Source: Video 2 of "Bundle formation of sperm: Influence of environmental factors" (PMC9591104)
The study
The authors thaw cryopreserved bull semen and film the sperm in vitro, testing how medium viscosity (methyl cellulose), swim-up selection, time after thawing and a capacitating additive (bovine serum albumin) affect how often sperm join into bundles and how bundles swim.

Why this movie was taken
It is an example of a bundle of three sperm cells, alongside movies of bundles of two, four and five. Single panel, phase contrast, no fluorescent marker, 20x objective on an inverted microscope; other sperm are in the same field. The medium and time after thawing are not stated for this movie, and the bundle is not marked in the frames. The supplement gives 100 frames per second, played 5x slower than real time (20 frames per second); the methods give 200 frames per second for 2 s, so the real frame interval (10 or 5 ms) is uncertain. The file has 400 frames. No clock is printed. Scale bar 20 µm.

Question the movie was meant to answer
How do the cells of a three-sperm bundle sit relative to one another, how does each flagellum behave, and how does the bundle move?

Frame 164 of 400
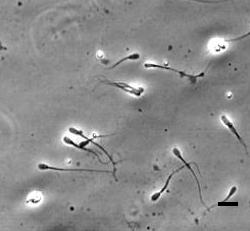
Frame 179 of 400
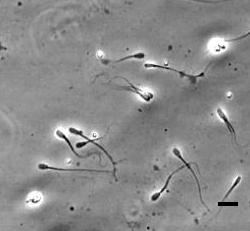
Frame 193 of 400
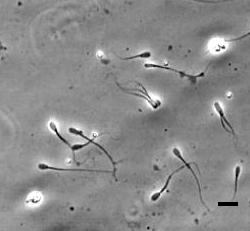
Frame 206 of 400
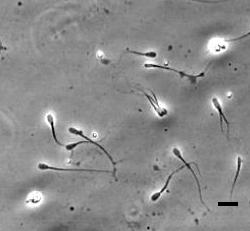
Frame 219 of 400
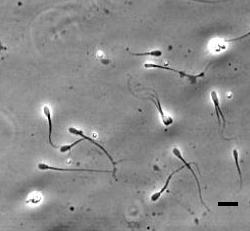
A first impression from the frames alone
The probable pair's two tails bow apart and rejoin like mirror images, on a steady beat. Seen: two tails fork nearly symmetrically behind the head region (172, 206) and enclose a closed lens at 251, then lie together at 263. The earlier notes followed this at about every six frames. Established: flow coupling between parallel flagella is usually discussed as favouring in-phase beating. Inference: the pair may be held in an opposed, near-antiphase state. This would follow if the two heads are attached in flipped orientation, so that each cell's asymmetric beat is the mirror of the other's. The three-sperm bundle's shapes return less faithfully, so the number and orientation of cells may set which phase relation is stable. A double-tailed single sperm is not excluded.

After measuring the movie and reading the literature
One sperm pair's tails drift out of step
In one probable joined pair of bull sperm the two tails do sometimes bow apart like mirror images, but only for a few beats at a time, because one tail beats faster than the other and they keep drifting between mirrored and parallel beating.

When sperm join by their heads, their tails beat only a few micrometres apart. Do such neighbours fall into step, and in which relation? The first reader saw a probable pair whose tails bowed apart and rejoined like mirror images, and proposed that the cells are held in opposition, perhaps because one is flipped.

What cannot be tested comes first. Neither tail could be recorded alone, so coupling is unmeasured; head orientation is unreadable; only one head outline is resolved, so two cells are likely but unproven.

The mirror-image openings are real, at frames 165-173, 192-205 and 247-252. But they are not the steady relation. Between about 209 and 238, and again from 254 to 275, the same tails swing together.

I traced both tails in every frame from 150 to 276. One beats every 5.6 frames, the other every 6.4. Their phase difference advances about 1014 degrees, nearly three cycles, and all 18 analysis settings agree (961-1021 degrees). Of nine successive windows, one is strongly opposed, two are strongly in step, and six lie between. Synthetic locked pairs came back locked. The tails keep their order: one is darker in 94-99% of separated frames far out, though only 70% nearer in, and swapping them at each meeting destroys the regular beat. Drift through all values is what the first reader said would refute the idea.

The simplest account of this one pair is two tails with different beat rates and weak coupling at most. Some measurements cut against plain drift: the slip is slower near in-phase and almost stops at frames 258-268. With about three slips this cannot be told from chance (p about 0.42).

The other pair I traced, in Video 1, does not drift steadily. It stayed near antiphase for about five beats, then moved nearer in-phase for the rest of its track, with almost equal beat periods. Mirror-like beating therefore occurs as a bout in two of two traced pairs and lasts in neither; steady drift occurs in one of two. No claim is made about bull sperm pairs in general.

The source paper says two-cell bundles could show synchrony and leaves waveform analysis to later work; none of its five figures plots phase. The nearest paper opened reports discordant frequencies in bovine bundles; phase slips between unequal flagella are known in algae; a 2009 study of conjoined bull sperm could not be opened. What remains is one phase trace of a known kind of behaviour.

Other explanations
1. Held antiphase from flipped heads (the reader's idea). FOR: mirror lenses in bouts; the Video 1 pair stayed near antiphase about 5 beats. AGAINST: in this pair phase passes through every value, the reader's own refutation test; the Video 1 pair left antiphase too. About 2%.
2. Intermittent in-phase locking with phase slips. FOR: slow stretches near 0 degrees; the Video 1 pair is mostly near in-phase. AGAINST: about 3 slips, p about 0.42. About 35% as a refinement of the best explanation.
3. Bistable in-phase and antiphase states. FOR: the 5-beat near-antiphase bout in Video 1, then a shift to near in-phase. AGAINST: the main pair moves fastest near antiphase. About 7%.
4. Tracking swap or frame artefact. FOR: traces merge at closures; tail darkness differs little at 20 µm. AGAINST: darkness order at 22-24 µm, the swap test, synthetic controls, 18 settings, parallel tails visible to the eye. About 3%.
5. Single sperm with two tails. FOR: one head outline. AGAINST: halo like undoubted pairs. About 15%; the drift does not depend on it.
6. Rolling of the pair changing the projection. FOR: not excluded in a 2D movie. AGAINST: would not give two tails different beat counts with constant order. About 5%.

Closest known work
PMC13031697 (opened), nearest: decomposition analysis of 6 bovine bundle videos; reports discordant frequencies and limited synchronisation. Same: tails in bovine bundles often not locked. Differs: no tail-by-tail phase. What is left as new: a frame-by-frame phase trace of one pair.
PMC9535079 (opened at search words): cites Woolley et al. 2009 (J Exp Biol 212:2215) for synchronisation among 2-4 bull sperm with conjoined heads. Woolley itself was not available here, so it may already describe drift in pairs.
PMC3973360 (opened at search words): phase slips between Chlamydomonas flagella of unequal intrinsic frequency; same kind of dynamics, other organism and attachment.
PMC7616080 (opened at search words): Chlamydomonas ptx1 switches between in-phase and true antiphase locking; nearest to the reader's claim, not matched here.
PMC4113993 (opened at search words): fluid-coupled Volvox flagella; cites Rothschild's 1949 bull sperm synchrony.

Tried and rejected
Per-frame two-line fit without continuity: failed when the tails merged, replaced by a path-constrained fit. Adler-type fit for in-phase attraction: p about 0.42, not claimed. Frames after about 276 dropped because the bright round body distorts tracking. Head counting from crops: inconclusive, and most comparison crops missed their targets. Speed by window varies from 0.34 to 0.71 px per frame with no clear relation to phase. My first estimate of about 3 near-antiphase beats in Video 1 covered only the flattest part; counted within 60 degrees it is about 5.

